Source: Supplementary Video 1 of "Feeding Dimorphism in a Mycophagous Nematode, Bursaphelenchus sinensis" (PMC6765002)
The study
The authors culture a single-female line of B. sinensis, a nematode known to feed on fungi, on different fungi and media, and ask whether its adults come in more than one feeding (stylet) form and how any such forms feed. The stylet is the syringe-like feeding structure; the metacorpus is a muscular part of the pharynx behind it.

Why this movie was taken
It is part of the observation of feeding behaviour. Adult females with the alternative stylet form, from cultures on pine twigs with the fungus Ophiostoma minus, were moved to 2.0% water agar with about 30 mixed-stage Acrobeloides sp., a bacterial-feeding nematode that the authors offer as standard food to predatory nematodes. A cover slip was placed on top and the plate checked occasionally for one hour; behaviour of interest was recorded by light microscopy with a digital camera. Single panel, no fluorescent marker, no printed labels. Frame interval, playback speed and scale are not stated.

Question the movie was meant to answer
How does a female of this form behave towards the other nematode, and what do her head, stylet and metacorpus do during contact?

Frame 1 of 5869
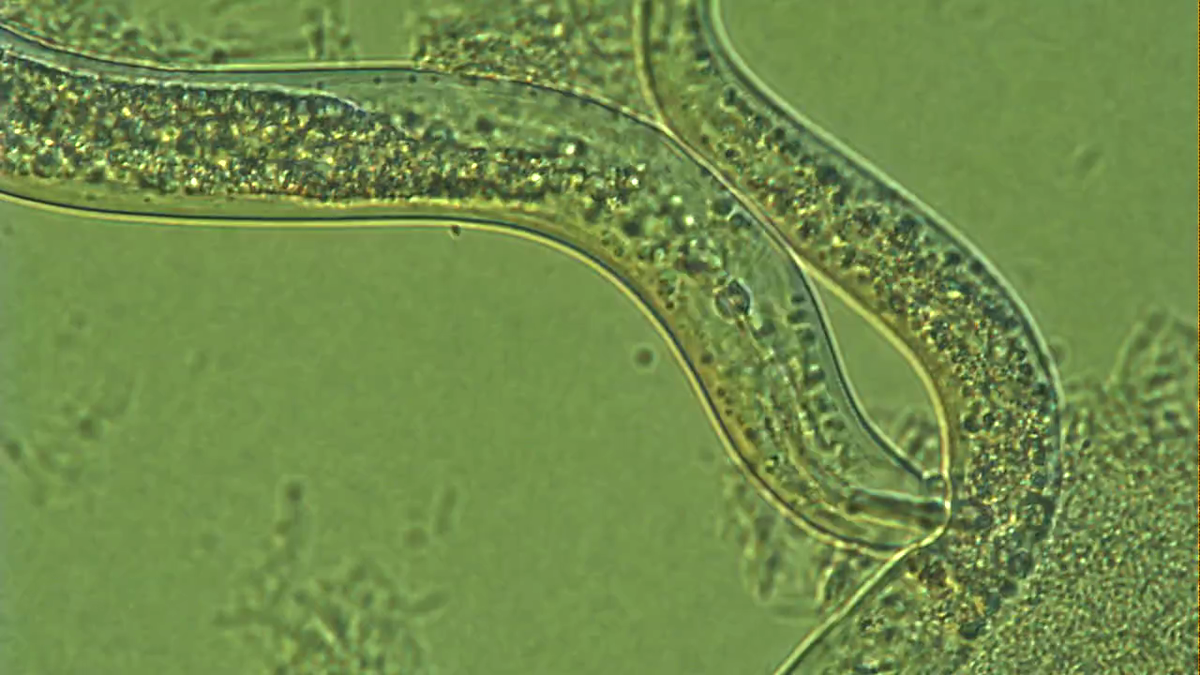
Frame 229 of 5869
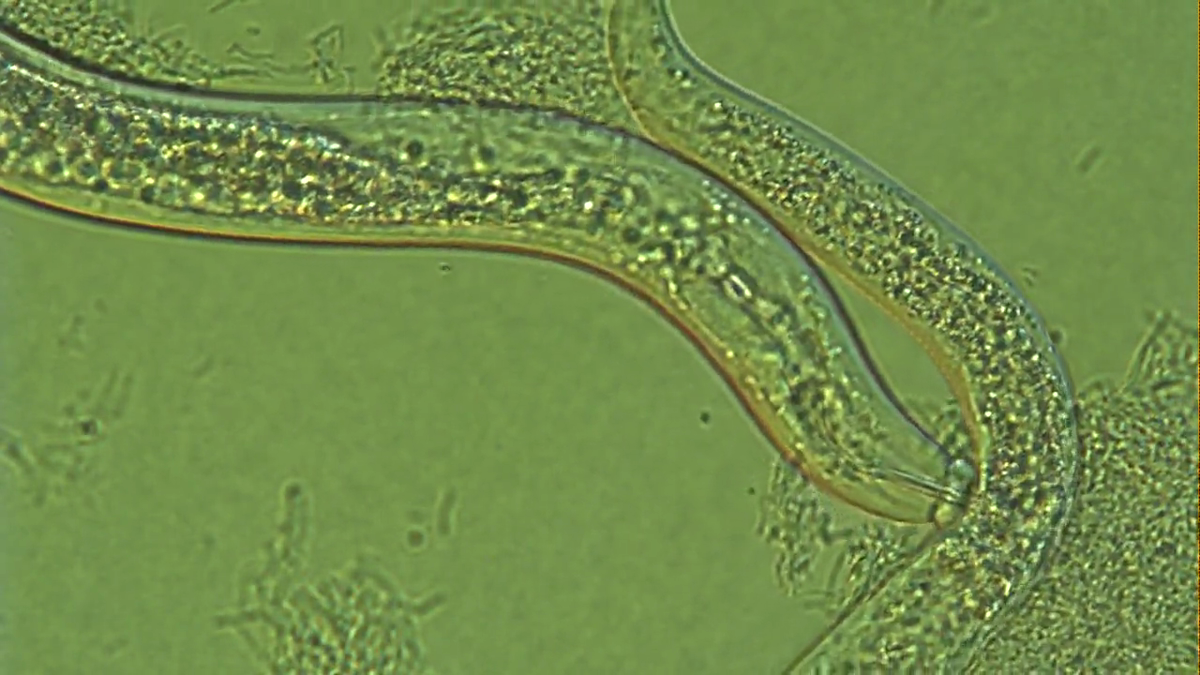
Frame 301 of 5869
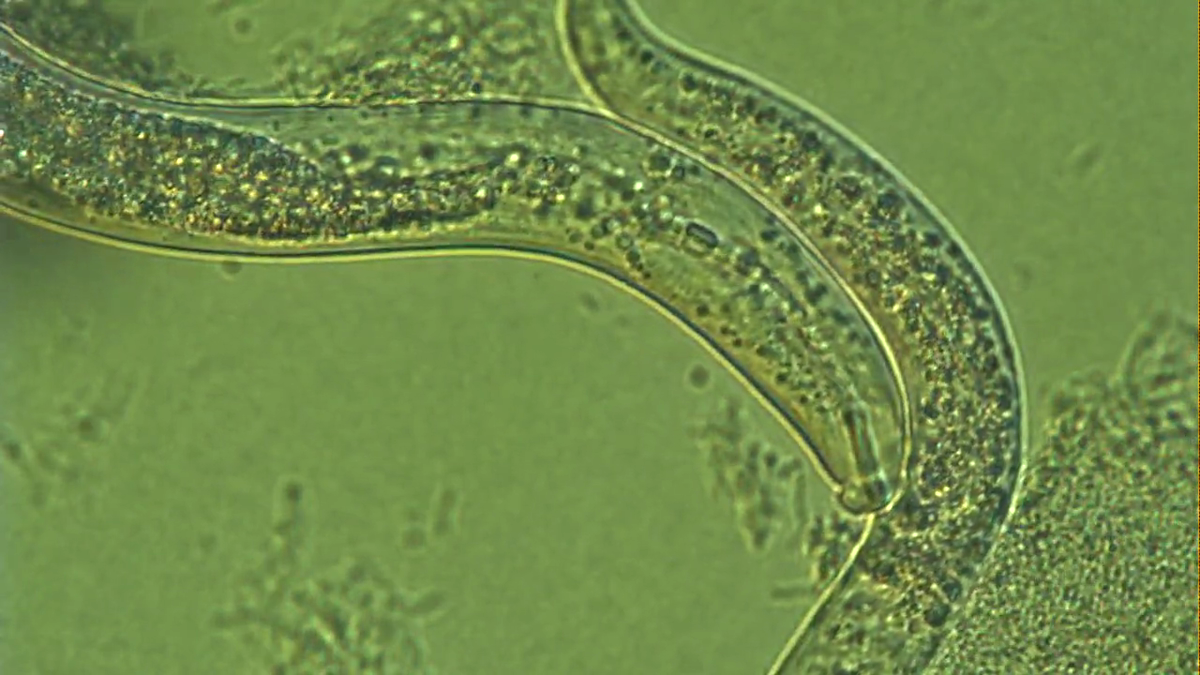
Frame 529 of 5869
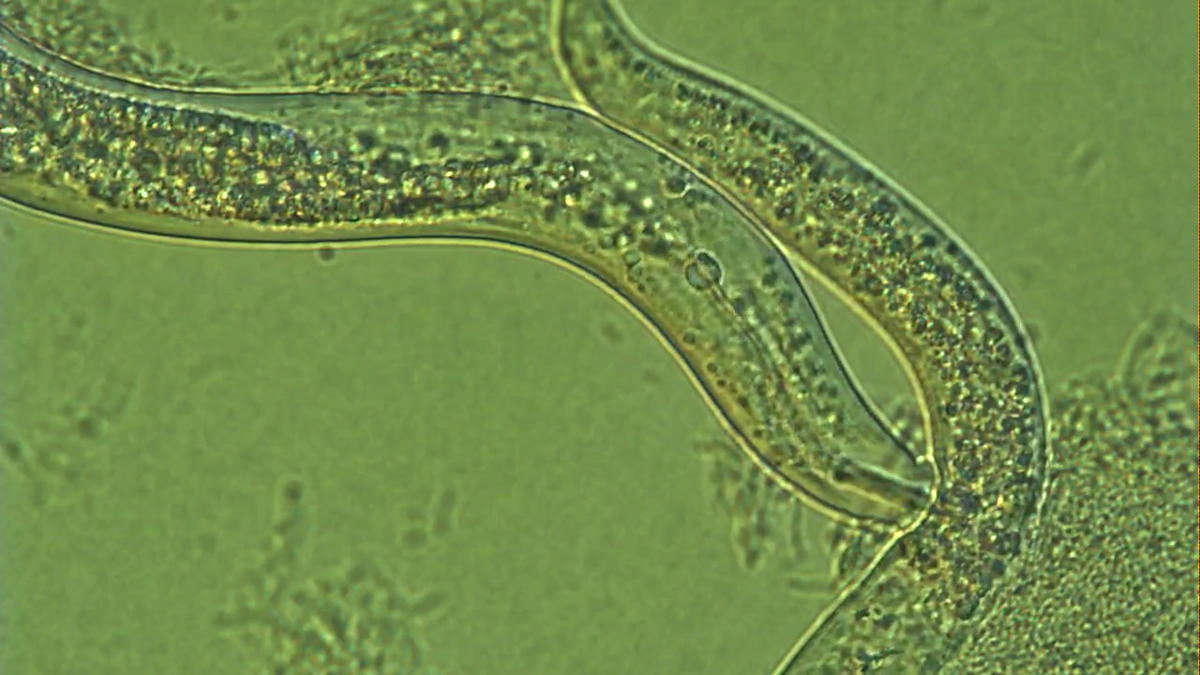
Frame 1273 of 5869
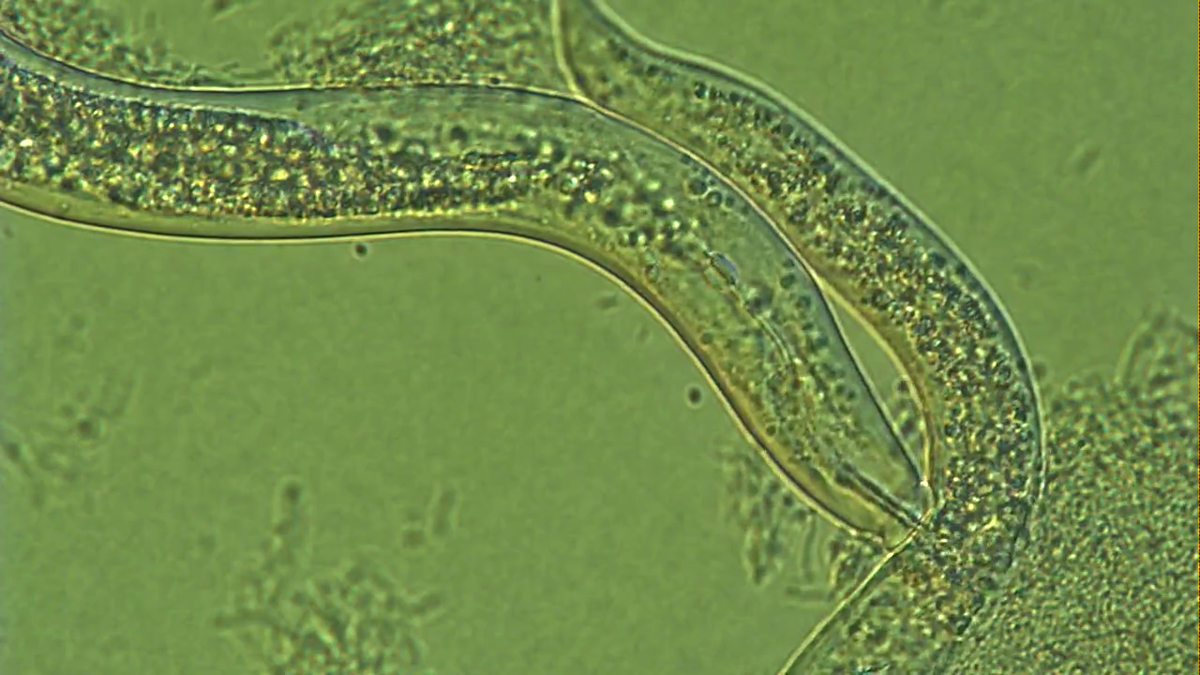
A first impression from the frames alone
She attacks by swinging the whole head about a fixed mouth point, with no resolved stylet thrusting. Frames: the stylet turns through tens of degrees, from pointing straight across the prey (3689, 4360, 4863) to lying nearly along it (301, 5701, 5869). Its base stays about as far behind the lips throughout and the gripped wall moves with the mouth. Known: fungal- and plant-feeding relatives typically pierce by repeated protractor-driven thrusts. Inference: against tough, flexible animal cuticle the stout alternative stylet may serve as a lever or cutting edge driven by body-wall muscles, or the thrusting phase may have ended before recording began.

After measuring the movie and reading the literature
Nematode predator rocks its apparently inserted feeding stylet
In one filmed meal, a female nematode rocks her whole head through nearly 100 degrees while her hollow feeding needle apparently stays about a third inside the prey, so the film shows feeding, which the authors already described as 'wiggling', and not how she pierced.

Three things this film cannot settle should come first: the stylet tip and the hole are not resolved, first contact is not shown, and there is one female, one prey and one movie.

Within that limit the rocking is real. The stylet turns from about -17 degrees at frame 4391 to +80 degrees at frame 5861, with 14 tracked swings in frames 1-3050. Large thrusts are not seen: in 33 of 33 readable frames, from 40 displayed, the distance from stylet base to gripped wall stays between 96 and 106 px, about 13 um. It is not perfectly constant. It falls somewhat as the angle rises (r = -0.49), automatic matching gave one unexplained 14.5 px outlier at 2380-3040 and noisy values in other blocks, and the sensitivity test was dependable only near 2 um. Small strokes, or strokes filling less than about a tenth of the time, remain possible.

Two parts of the description fail. The mouth is not a fixed point in the image: it wanders 3-5 um and the quietest point lies part-way along the stylet. Drift was not removed and in the first half base and mouth wander alike, so the true pivot is open. And 'attack' is probably the wrong phase. By the scale bar of Fig. 3 the visible stylet is 13 um, whereas the whole stylet is 20.6 um in Table S3. About 7 um is therefore apparently inside the prey from the first frame. Dark lines carry on past the wall in three episodes, although most frames are unreadable there, and the metacorpal valve stands wide open in 3 of 16 selected frames. The best reading, about 80% likely, is feeding after piercing had ended, an alternative the first reader also allowed. Levering or cutting the cuticle open gets no support, but enlargement of the hole is untested.

The paper already reports this in words: the predator 'occasionally wiggled its stylet during feeding by moving its head', unlike Seinura and Ektaphelenchoides, and prey capture was not clearly observed. Only the numbers are added here. Searches found no other description; the original Seinura and Ektaphelenchoides papers were not reached.

What the rocking is for remains open. Sweeping prey tissue and plain uncoordinated movement both fit. A film from first touch, with the tip in focus and several females of both forms, would decide.

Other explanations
1. Swings cut or lever the cuticle open (first reader). For: large excursions; mouth and wall move together. Against: the stylet is apparently in already at frame 1; no slit or leak seen in the frames viewed, though the hole is not resolved and enlargement is untested. About 10% as the way of entry.
2. Swings stir prey contents or sweep the tip to new tissue, compatible with the best explanation. For: tip apparently inside, valve opens in the swinging part of the movie. Against: no tip path, contents flow or ingestion measured. About 30% as function, inference only.
3. Prey struggle or field shift turns the head. Against: stylet angle changes by tens of degrees while nearby background debris keeps nearly the same position. A field shift at about 170-350 exists. About 5% as main cause.
4. Small (<1-2 um) or brief protractor strokes. Not excluded (a check and the 9% sampling limit); one unexplained 14.5 px automatic outlier.
5. Uncoordinated movement without mechanical function, as the authors' 'not clearly coordinated' suggests. Not excluded; about 40% as function.

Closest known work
Nearest, opened: PMC6765002 (source). Same movie and same behaviour in words; left as new are only the numbers (angle range, near-constant base-to-wall distance). It cites Hechler (Seinura tenuicauda), Kanzaki et al. (S. caverna) and Kanzaki (Ektaphelenchoides spondylis) as predators that keep the head still while feeding; those originals were not reached. PMC7787460 (Seinura from Japan; passages opened): S. caverna feeding easily observed, no head swings in the passages found. PMC8985986 (Bursaphelenchus suri; opened, only abstract passage returned): dimorphism in the genus, no kinematics in that passage. PMC5677172 (Pristionchus, abstract only, not opened): movable tooth, different mouth. PMC13685373 (Meloidogyne, abstract only, not opened): stylet thrusting before host penetration, different phase and target.

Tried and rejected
First tracker failed in other focus states; anchors and a wider search fixed most but not all. Automatic base and lip matching in mixed-focus blocks gave changes with SD 5.6-11.6 px and was not used outside 2080-3040; hand reading replaced it. A pivot search on the automatic track was biased by sliding along the shaft and was redone with hand-read ends, without drift removal. A badly cropped metacorpus sheet was replaced by a check. Searches for head swinging in related feeding nematodes returned no other description.

